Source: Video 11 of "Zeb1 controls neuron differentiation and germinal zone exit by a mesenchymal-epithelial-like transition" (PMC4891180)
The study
The authors work with granule neuron progenitors and granule neurons (CGNs) from early postnatal mouse cerebellum. They raise or lower Zeb1, a known regulator of epithelial polarity, and add back individual genes to test how these affect differentiation, shape, adhesion and migration.

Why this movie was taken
It belongs to a set of dissociated-culture movies comparing control cells, cells over-expressing Zeb1, and cells over-expressing Zeb1 together with one added gene. Here the cells received Zeb1 plus Pard3a, a polarity protein. CGNs were purified from postnatal day 7 mice and nucleofected with the expression vectors. Green is JAM-C-pHluorin, a tagged adhesion receptor used to show adhesions; red is H2B-mCherry, marking nuclei. Single panel, spinning-disk confocal. The printed clock (h:min:s) runs from 03:46:08 to 05:15:59 over 46 frames, so about 2 min per frame; what its zero refers to is not stated. Scale bar 10 µm.

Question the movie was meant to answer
What do the JAM-C label and the contacts between cells look like over time when Zeb1 and Pard3a are expressed together?

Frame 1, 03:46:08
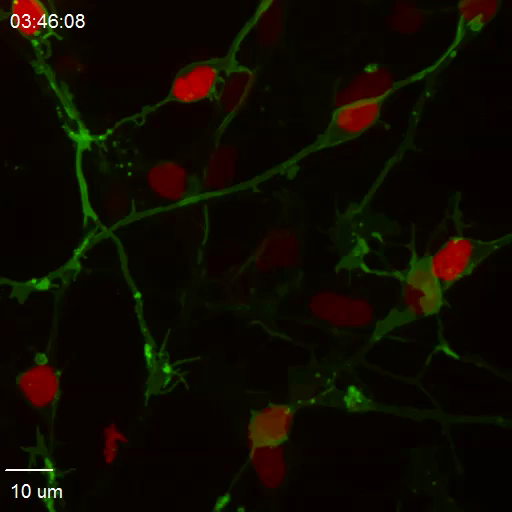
These are cerebellar granule neurons and their progenitors, cells that normally proliferate, then extend neurites, adhere to neighbours and migrate as they differentiate. JAM-C is an adhesion receptor that binds JAMs on opposing membranes, and its cytoplasmic tail binds the PDZ domains of Pard3. In earlier work on these neurons, Pard3a promoted JAM-C delivery to the surface and the adhesion that accompanies leaving the germinal zone. pHluorin is quenched in acidic vesicles, so its signal mostly reports surface-exposed JAM-C. Because Zeb1 represses polarity genes, the experiment asks whether restoring Pard3a is enough to sustain adhesion while Zeb1 stays high.

At this point many cells are already polarised and connected. A spindle-shaped soma, its H2B-marked nucleus nearly filling it, sends processes from both ends, and one long neurite ends in a growth cone bristling with filopodia. JAM-C outlines membranes but is concentrated where processes meet or cross and in growth-cone patches, consistent with adhesions, although overlapping membranes could also add signal. In the close-up, two touching somata sit beside a broad, JAM-C-rich lamella, joined to it by a thin process. One small, irregular H2B body could be mitotic chromatin or a dying nucleus. One frame cannot show whether these contacts last.

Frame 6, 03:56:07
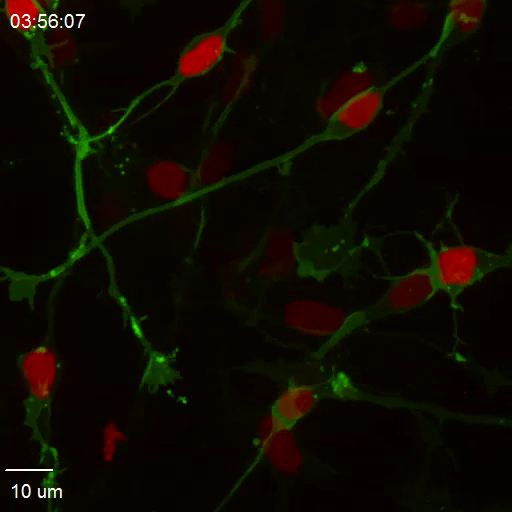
The neurons are migrating while keeping many of their contacts, so adhesion here does not mean immobility. The spindle-shaped cell near the branched JAM-C junction moves its soma about 6 µm away in 10 min, yet its trailing process stays anchored there. The once-kinked process straightens, and a side loop opens into a second fine strand, probably under tension as the soma is pulled forward. The junction and the main neurite crossing shift by only 2–3 µm, with little loss of JAM-C.

Other contacts are remodelled. In the lower cluster, one soma slides about 6 µm off its neighbours and uncovers a second nucleus beneath it. The broad lamella spreads away from the paired somata, and its thick bridge to them is replaced by fine strands. The long neurite's growth cone swaps filopodia for a lamellar fan within about 4 min, then shrinks; JAM-C puncta appear beyond its edge, possibly membrane left behind. The irregular H2B body has not changed, which slightly favours a dying nucleus, though arrested mitosis remains possible.

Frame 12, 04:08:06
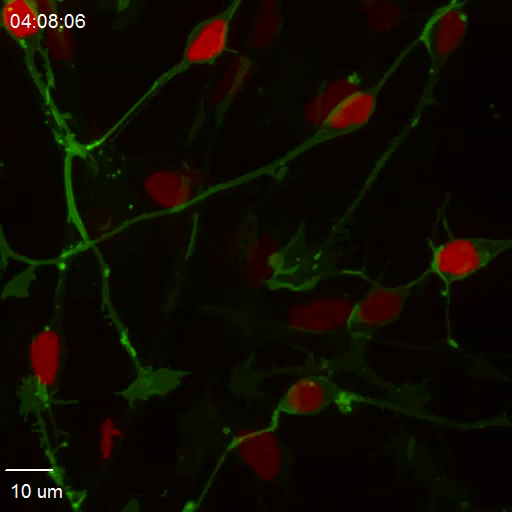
The neurons keep exchanging soma contacts while their neurite junctions hold. The spindle-shaped cell advances its soma about another 5 µm by 04:04, then halts and slips back slightly. Its branched JAM-C junction shifts about 2 µm the other way, so the gap between them widens to about 36 µm and the curved process becomes nearly straight without detaching. This supports the tension idea: the junction probably bears load, anchored to cytoskeleton. Its side strand shortens and is lost as a separate loop. Above the junction, the neurite bundle partly splays into finer strands.

The paired somata part by roughly 8 µm, mostly because the dimmer one moves; they are still linked by a thin process, and the dimmer one comes to lie against an elongated neighbour, with JAM-C between them. In the lower cluster, one soma advances toward the persistent JAM-C patch, leaving a drawn-out process draped over the cells it left, whose two nuclei overlap into a single outline by 04:02.

The broad lamella, probably the growth cone of the neurite running to it, stays spread until about 04:04, then collapses into bright, folded edges, where stacked membrane could mimic adhesion. The other growth cone respreads instead, so its earlier shrinkage was part of a cycle. The irregular H2B body is unchanged.

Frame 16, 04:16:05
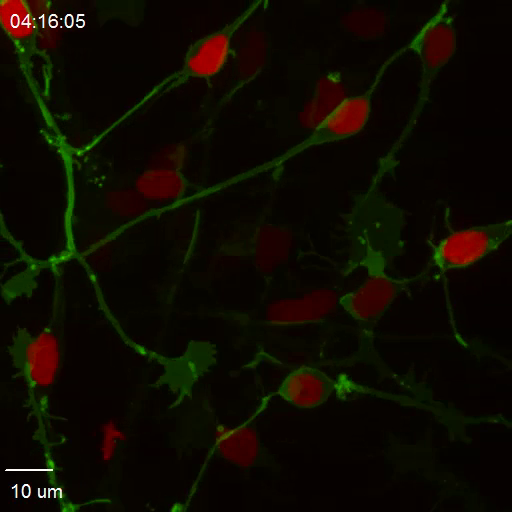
The growth cones are now relocating faster than the somata, and one makes a new JAM-C-rich contact. The collapsed lamella refolds into a thin fan by 04:10, then withdraws its far side back toward its own neurite, leaving branched retraction fibres. As it passes the dimmer of the paired somata, a bright patch forms between them by 04:12–04:14 and persists; it could be surface JAM-C gathering at an adhesion or simply two membranes overlapping. The other growth cone shifts about 8 µm sideways and fans out, bending its neurite.

The spindle-shaped cell reverses: its soma slips back about 3 µm while its junction shifts about 2 µm away, so the gap stays near 37 µm and the process stays straight. That is what a stretched, anchored process pulling on its soma would produce, although a switch in the cell's own motor activity could also do it. The paired somata drift a few micrometres further apart, still tethered. The dimmer one keeps its JAM-C cap as the elongated nucleus moves off, so that signal was largely its own rather than proof of a junction. The lower cluster's patch persists, and so does the main crossing, though it slides about 4 µm; these neurite contacts are durable but not fixed in place.

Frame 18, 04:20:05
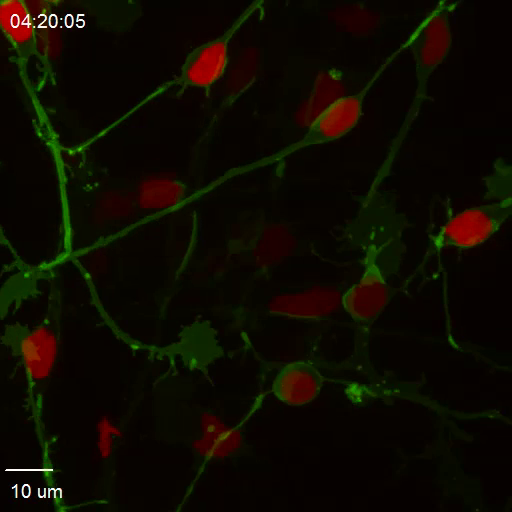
The neurons are loosening soma-level contacts, though most keep thin links. In the lower cluster, the soma beside the persistent JAM-C patch loses its taper and rounds up, while the patch shifts a few micrometres away. Only a fine strand now spans the gap, and the patch stays bright, so JAM-C retention there does not require close soma apposition. Underneath, the overlapping nuclei slide about 4 µm along and become irregular in outline, passing the overlying neurite without breaking it.

The brighter of the paired somata moves another 4 µm or so away; their tether thins and beads, and its continuity is now hard to confirm. The dimmer soma's patch pulls clear of it at 04:18, then a JAM-C-rich cone reaches toward the growth cone by 04:20. That corrects the earlier "persists": this contact is being remade, probably by a short process probing the lamella, although overlap remains possible.

The other growth cone rounds into a broad fan, leaving retraction fibres. The spindle-shaped cell slips back another 2 µm, still anchored. Its junction has lost about a quarter of its JAM-C signal since 04:08 while the neurite strand below it has not dimmed overall, so surface JAM-C is probably leaving the node or spreading along the bundle without the contact failing.

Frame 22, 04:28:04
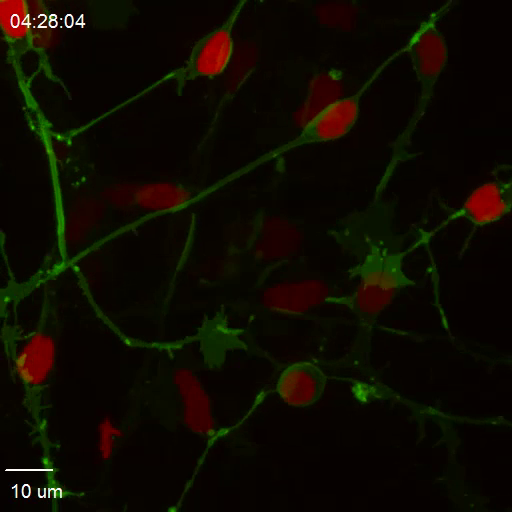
The dimmer of the formerly paired neurons is rebuilding a JAM-C-rich connection to its departing partner. Its cone-shaped protrusion broadens while a lamella extends toward it from the brighter cell's process. By 04:26 they meet, and by 04:28 a wide fan caps the dimmer soma, with a seam suggesting two apposed membranes. This revises my earlier doubt about the tether: the cells are visibly relinked, although whether the original strand survived is unclear. Meanwhile the brighter soma advances about 6 µm, leaving its branch point behind on a lengthening process. The dimmer soma's JAM-C cap on its other side narrows into a short process, probably as actin-driven protrusion reshapes the membrane and carries surface JAM-C with it.

In the lower cluster, the H2B outline beneath the neurite moves out by about 8 µm and elongates. Two nuclei overlapped here earlier, so this could be one nucleus deforming during nucleokinesis or two sliding past each other. The neurite remains intact and now kinks at the outline's rear, beside JAM-C puncta, hinting at attachment. The spindle-shaped cell resumes its advance by nearly 3 µm. Its junction shifts a few micrometres with its bundle and holds, although its JAM-C stays reduced.

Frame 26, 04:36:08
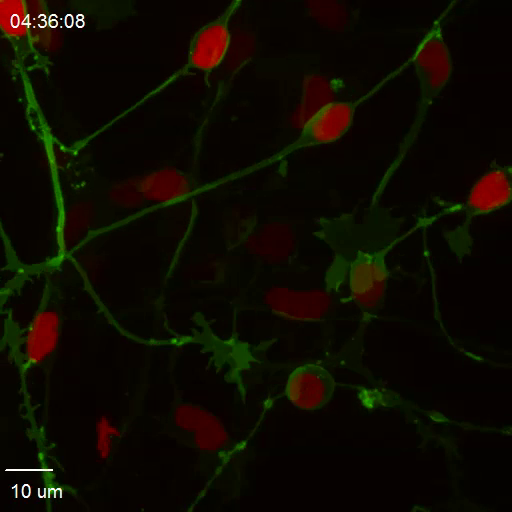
The two relinked neurons consolidate their connection. The fan capping the dimmer soma spreads over part of its nucleus by 04:32, then narrows into a cord toward its partner. The dimmer soma shifts about 3 µm, but roughly at right angles to that cord, toward the neighbouring growth cone, while the partner inches onward; the gap widens slightly, so nothing here shows the link pulling the soma in. The JAM-C overlying its nucleus means the earlier seam could be overlapping sheets rather than a junction. The partner sprouts a small lamella from a side process.

The wandering growth cone fans, swings and by 04:36 elongates into branches, while a JAM-C punctum and the bend in its shaft shift about 10 µm toward it, probably as the shaft re-anchors. Beside that punctum the shaft puts out a thin filopodium that meets the tip of a faint process from another cell, possibly a new contact.

In the lower cluster, the elongated H2B outline reverses by about 5 µm toward the overlying neurite and becomes two-lobed, as a bent nucleus or two overlapping ones would. The kink shifts the same way, JAM-C retained, supporting mechanical coupling. The lower-left soma also moves about 5 µm toward the neurite crossing, which stays intact.

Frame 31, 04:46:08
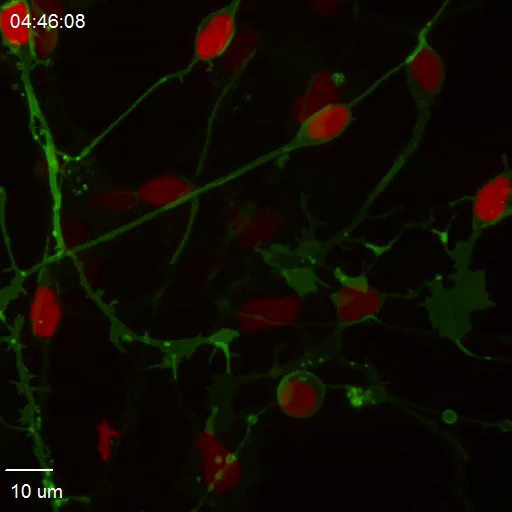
The neurons are dismantling the connection they had just consolidated, so that JAM-C-rich link lasted only minutes. Between 04:38 and 04:44 the cord to the departing partner thins and turns sinuous, leaving a JAM-C-rich knot that has pulled off the dimmer soma's cap and stays joined by at most a fine strand. The soma shifts about 5 µm directly away from the partner, consistent with released tension. The partner's small lamella meanwhile grows to over 10 µm across, reaching its own dangling branch, probably by Arp2/3-driven actin assembly. The neighbouring broad growth cone leaves the dimmer soma and folds up.

The possible new contact I noted beside the wandering growth cone did not last: the filopodium is gone by 04:38, and the faint process's tip draws back several micrometres. The lower-left soma keeps moving toward the main crossing, another 5 µm along its own process, probably by nucleokinesis.

In the lower cluster, the H2B outline crosses under the neurite, which stays continuous but beaded. The rounded cell's other neurite also swells into ring-like varicosities, perhaps stress in that cell. The main crossing holds, and the branched junction begins to regain JAM-C from about 04:44. The spindle cell's gap from it widens by about 4 µm, so the process is still being drawn out; its thin shaft stays straight and bends only where it joins the soma's broader base.

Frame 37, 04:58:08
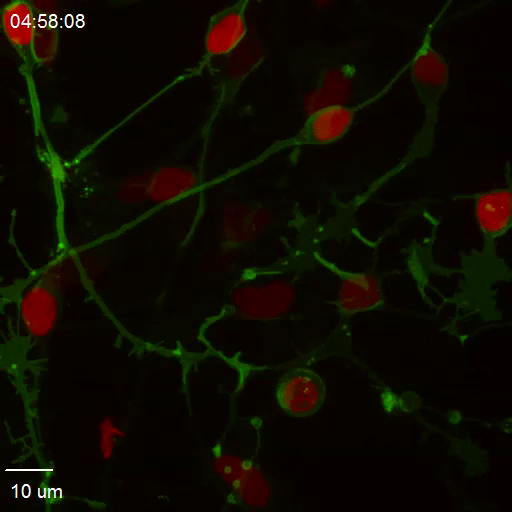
The dimmer of the formerly paired neurons redirects its adhesive protrusion. From 04:50 its JAM-C-rich cap narrows into a curved process roughly 10 µm long, reaching the neighbouring broad growth cone's edge rather than the knot left from its lost partner. JAM-C is probably being carried in remodelled membrane; whether a junction forms there is unclear. The partner's lamella elongates, then splits into lobes from 04:54. By 04:58 one has respread and the other has shrunk to a folded, branched remnant, as if protrusion and retraction were competing within one cell.

The rounded cell looks increasingly isolated. Its links fade, and the persistent JAM-C patch jumps about 5 µm away after 04:56, like recoil from a broken strand. Beaded neurites and newly mottled H2B favour degeneration. Below, the H2B outline shifts about 6 µm and stays two-lobed at the beaded neurite, either a constricted nucleus or two overlapping ones.

The wandering growth cone forks. The main crossing holds. The branched junction thickens into a knot as its JAM-C returns to its starting level or slightly above, while the spindle cell's process lengthens by another 2 µm or so and stays attached. In other granule neurons, JAM-C adhesions coalesce in the trailing process as the soma moves past (PMC4289176); a similar gathering may be happening here.

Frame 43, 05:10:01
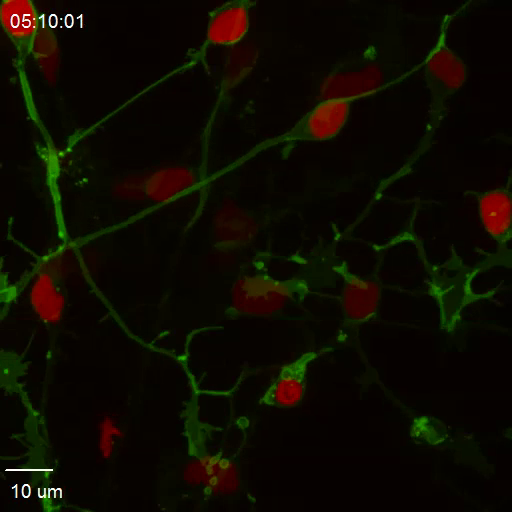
The rounded neuron is changing shape rather than simply becoming isolated. From 05:02, JAM-C gathers on one side, and by 05:10 its round outline has given way to a tapered cone aimed at a JAM-C punctum beneath the dimmer soma. That resembles repolarisation, so my isolation reading was premature. However, ring-like vacuoles fill the cone and the nucleus shrinks from about 8 to 5–6 µm, so shrinkage during degeneration remains at least as likely. The former persistent patch moves another 10 µm away and merges with its adjacent swelling into a granular body, also suggesting breakdown.

The wandering growth cone turns, fans out by 05:04, then advances over 15 µm to the lower nuclei, where its lamella meets ringed JAM-C swellings, possibly a new contact.

The dimmer soma's adhesive process retracts to a stub as the neighbouring lamella spreads over a different nucleus, so no stable junction formed. The partner's lobes alternate, rejoin, then fold again. The main crossing and branched junction still hold.

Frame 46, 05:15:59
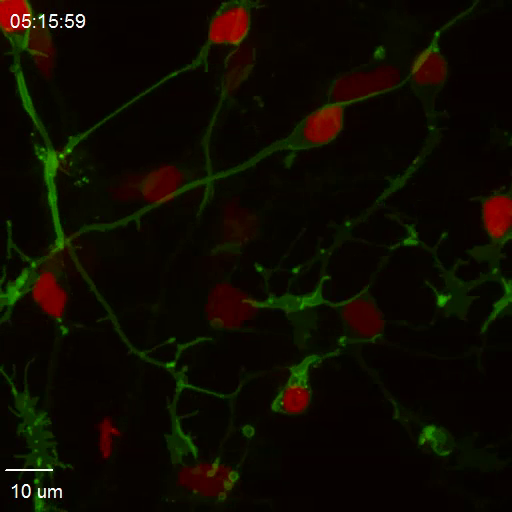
The dimmer soma and the neighbouring growth cone are remaking their JAM-C-rich contact, so last note's retraction was another turn of the cycle. By 05:12 the returning lamella meets the soma's stub and broadens along the soma's edge. By 05:16, as the soma shifts about 4 µm away, the contact is drawn out into a narrow cord; the cord is curved, so it need not be under much tension. The other nucleus the lamella covered slips about 6 µm away.

The rounded cell's cone thins into a beaded process reaching the punctum beneath the dimmer soma. That weakens the isolation reading, but vacuoles persist, so degeneration remains possible. The wandering growth cone pulls back slightly while the ringed swellings shift away, so that contact did not consolidate. The partner's lobes keep spreading and collapsing around a bright knot.

The branched junction and main crossing have now lasted the full 90 min, although each has shifted by 8–9 µm and the junction lost and regained JAM-C on the way: these cells can sustain JAM-C-rich neurite contacts while soma and growth-cone contacts turn over within minutes. Attributing that durability to Pard3a requires the Zeb1-only comparison.

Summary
These cerebellar granule neurons form contacts through the adhesion receptor JAM-C, whose tail binds Pard3 PDZ domains, while cytoskeletal forces move their somata and growth cones. They combine durable neurite contacts with short-lived soma and growth-cone contacts. At 03:46 many neurons are already polarised and connected. By 04:04 the spindle-shaped cell has carried its soma some 10 µm away from the branched JAM-C junction; it slips back about 6 µm by 04:20, then advances again, its process attached throughout. The lower-left soma travels nearly 20 µm toward the main crossing, half of it between 04:28 and 04:46. The paired somata separate, relink through JAM-C-rich membrane by 04:28, then lose most of that link by 04:46. The dimmer one contacts a neighbouring growth cone repeatedly, including near 04:58 and 05:16. Other growth cones cycle between fans, branches and retraction. In the lower cluster, a soma rounds up by 04:20–04:28, its neurites bead by 04:46, and by 05:16 it is small, vacuolated and tapered, probably degenerating. The branched junction and main neurite crossing remain at 05:15:59, after 90 min.

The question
With Zeb1 and Pard3a expressed together, JAM-C outlines neurites and somata and is enriched at neurite junctions, growth-cone patches and some cell-cell contacts. The branched junction and main crossing persist in every frame (03:46 to 05:16), but not unchanged: each shifts by 8–9 µm, and the junction loses roughly a quarter of its JAM-C by 04:20 and regains it by 04:58. Soma and growth-cone contacts form and dissolve within minutes (04:16, 04:28, 04:58, 05:16). In the companion Zeb1-only movie, JAM-C-labelled membrane outside nuclei covers about one sixth of the area seen here and contacts are sparse; in the control movie it covers about half. That fits Pard3a restoring surface JAM-C and contacts, but each condition is a single field, with expression and display gain uncontrolled. Duration alone does not separate the conditions, because a touching soma pair and a long neurite also persist for 90 min with Zeb1 alone. Bright label can also reflect overlapping or folded membrane, and neither transgene's level is visible in individual cells.

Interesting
1. The branched junction may bear load. The spindle cell's nucleus-to-junction distance grows from roughly 26 to 46 µm without detachment, and when the junction shifts away between 04:04 and 04:20 the soma slips back with it, leaving the gap nearly constant. Attachment is clear; tension is moderately likely. Laser-cutting the process and measuring recoil, with and without Pard3–JAM-C binding, would test this.

2. The lower nuclei and the overlying neurite seem coupled. The neurite kinks beside JAM-C puncta at 04:28 and shifts with the reversing H2B outline by 04:36. This could mean adhesion at the cell surface over the nuclei, or merely physical obstruction; two nuclei overlapped here earlier, so the outline's bending may be sliding rather than deformation. I have low to moderate confidence. Volumetric imaging with a membrane dye and JAM-C blockade would separate them.

3. Ring-like JAM-C swellings accompany the rounded cell's shrinkage (04:58, 05:16). Because pHluorin dims in acid, the ringed membranes are probably surface-exposed or border near-neutral compartments, perhaps vacuoles or blebs of degeneration. I am fairly confident of the rings, less so of cell death. A brief extracellular acid wash and annexin V or caspase reporters would test each, and comparing frequencies across conditions would test whether either transgene contributes.

